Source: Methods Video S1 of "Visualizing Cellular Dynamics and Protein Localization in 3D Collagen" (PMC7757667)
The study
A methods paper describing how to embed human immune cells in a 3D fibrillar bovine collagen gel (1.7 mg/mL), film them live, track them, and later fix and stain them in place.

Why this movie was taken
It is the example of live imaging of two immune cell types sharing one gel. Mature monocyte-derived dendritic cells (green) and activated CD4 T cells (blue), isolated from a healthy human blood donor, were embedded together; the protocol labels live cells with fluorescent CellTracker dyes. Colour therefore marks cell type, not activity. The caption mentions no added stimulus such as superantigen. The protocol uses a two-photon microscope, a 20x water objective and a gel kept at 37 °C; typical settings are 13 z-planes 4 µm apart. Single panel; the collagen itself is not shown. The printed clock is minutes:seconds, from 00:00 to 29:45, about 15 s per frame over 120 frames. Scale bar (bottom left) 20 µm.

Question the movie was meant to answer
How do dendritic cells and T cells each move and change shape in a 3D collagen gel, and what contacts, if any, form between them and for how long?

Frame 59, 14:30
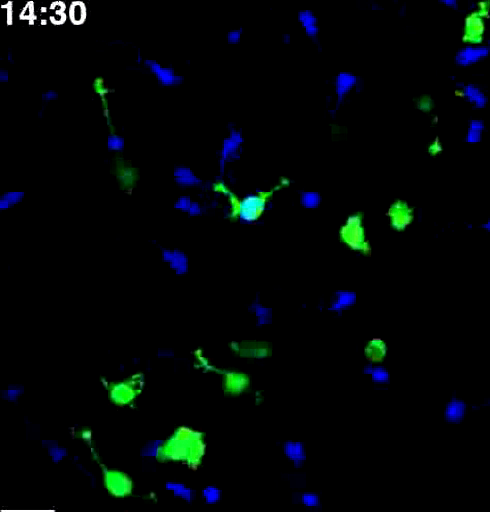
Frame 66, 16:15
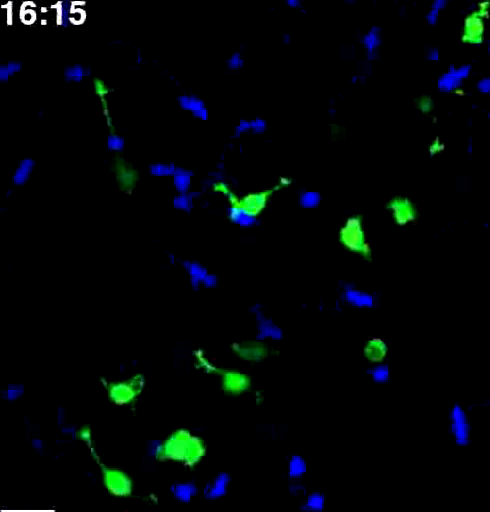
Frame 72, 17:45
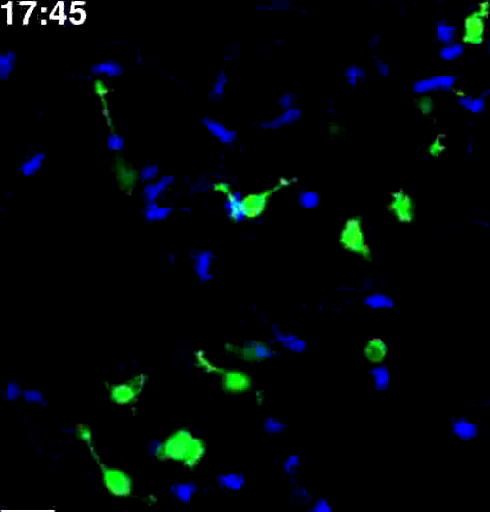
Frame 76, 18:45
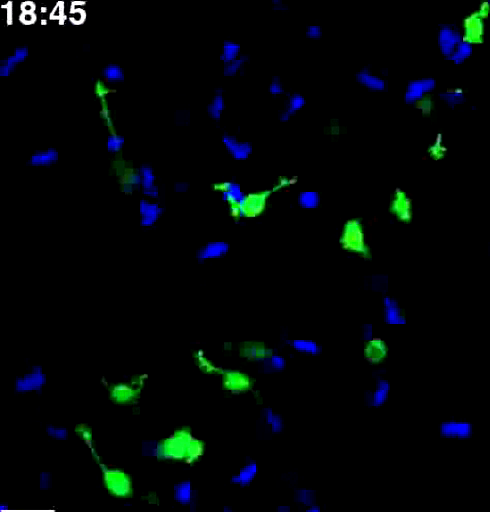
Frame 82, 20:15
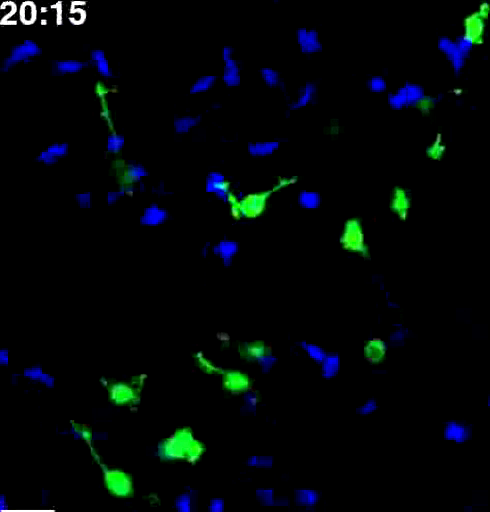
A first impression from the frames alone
Successive T cells use the same lane from one dendritic cell to the next. Seen: after T cells leave the central cell's left side (about 13:30-14:15), a small cluster works across this gap and part of it reaches the faint body at about 19:30-20:15. The long-followed T cell leaves the same dendrite tip at about 21:15-21:30 and crosses nearly the same strip, reaching the same body by about 23:45. The notes describe these journeys separately and call later crowding chance. Inference: a shared collagen track, a channel widened by the first cells, or a cue from the second dendritic cell could guide both. Other T cells head in other directions, so this could still be coincidence between two close neighbours.

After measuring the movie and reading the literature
T cell path sharing, no commoner than chance
Two T cells in a collagen gel left the same arm of one dendritic cell minutes apart and moved along roughly the same strip to a neighbouring dendritic cell, but path sharing like this is no more common in the movie than randomly shuffled tracks would give.

T cells scanning for antigen travel from one dendritic cell to another, and it would matter if that travel ran along shared lanes. The decisive test available here came out against the idea: shared paths are no more common than in shuffled tracks. Three-dimensional tracks, a collagen image and receptor blocking, which could test the cause, are not available.

The reader's description itself is right for two cells. One T cell leaves the left dendrite tip of the central dendritic cell at about frame 53 and reaches the faint neighbour's edge by about 84. Another leaves the same tip at 82-84 and overlaps that neighbour at 96-98. A kymograph shows both as separate streaks about 7.5 minutes apart. They share a contiguous 55 pixels if a 12-pixel tolerance is allowed, but only 19 pixels at 8, so 'nearly the same strip' means a strip about one cell wide. A third blob cannot be traced to its origin.

Of about five or six departures from that side, two clearly took this strip. A lower cell passed beneath the neighbour, one went up, and an earlier one faded out. The second traveller did not stop at the neighbour but went past it. This weighs against an attracting cue, although several T cells from different sides are near that cell late in the movie.

With 91 tracks, the number of same-direction shared stretches is within chance at every tolerance tested. The pair in question is the longest at 12 pixels, yet 23 to 45% of shuffled movies contain one as long. Random-heading segments from the tip reach the neighbour in only 3 to 6% of trials, which makes two arrivals mildly surprising, but the place was picked because it looked interesting. A weak effect could be missed.

I withdraw an earlier claim of a second, longer pair. The two paths meet at both ends but lie up to 28 pixels apart between.

The best account is coincidence between persistent migrants and close neighbours, with a shared gel route possible but unshown. The source paper plots these tracks, flipped, in Figure 8B without remark; Figure 6 and the graphical abstract add nothing. Uneven path density of human CD4 T cells in collagen, attributed to fibres, was described in 2000. What remains new is one anecdotal pair. Seen: two similar projected paths. Untested: whether they share depth, and why.

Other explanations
(1) Shared collagen route or pore (contact guidance), 0.25: biologically expected and known in such gels; not excluded, since weak effects are hard to detect: in the earlier, looser metric 4 or 8 planted followers were visible but 2 only modestly. Power of the contiguous test was not separately measured. Against: a check. (2) Channel opened by the first cell, 0.04: T2 faster than T1, but n = 1 pair and T1 detoured. (3) Cue from the second DC, 0.05: for, several T cells from different sides are near this DC late on; against, T2 passes without arrest, the lower cell misses, an upper cell touches the stalk near frame 101 and turns away. (4) Other, including identity mix-up in the cluster, 0.04. Different depths appearing as one lane is a form of coincidence and cannot be excluded: T1 peak brightness is mostly 167-227, T2 255, from depth or dye load. Compression artefact is rejected for the two streaks.

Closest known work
Nearest: PMC2276041 (Friedl and Brocker 2000; opened): human CD4 T cells in 3D collagen, overlaid paths showing 'certain areas with high path density as opposed to other areas that are rarely contacted', putatively guided by fibres. Same cell class, gel and idea; what is left here is only one timed pair between two named DCs, which does not beat chance. PMC4798282 (2016; opened): lymph node hotspots above a random-walk null in 37 of 41 fields; places, not lanes, in vivo. PMC8416057 (opened): human cytotoxic T cells in collagen, porosity and nuclear deformation limit migration; no lane reuse in the passages read. Seen only as search openings, not opened: PMC8956187 (cells make self-reinforcing fibre cues), PMC3310707 (model of stromal networks), PMC8033042 (T cells respond mainly by speed, not direction, to CCL19).

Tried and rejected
RETRACTED from my first report: 'a second follower pair retraces 123 px of curved path', with its 0.1% and 3.9% shuffle figures. That metric measured the spread of all meeting points and counted paths that meet at both ends. Measured directly, the later cell is up to about 28 px from the earlier path in the middle; the contiguous shared stretch is 42-48 px, and pairs of at least 40 px are not in excess. The older span counts and the 29% figure use the same flawed metric and are replaced by a check. Also tried: direction alignment, at chance; raw co-visit excess p 0.02-0.03 at 6-8 px, weaker after resampling by distance (0.05-0.15) and after excluding DC surroundings (0.06-0.22); brightness as depth, inconclusive, 12% of T cell pixels saturated; third follower, identity unresolved. T2's automatic track was broken in three and joined by hand, with its full path used in the test.

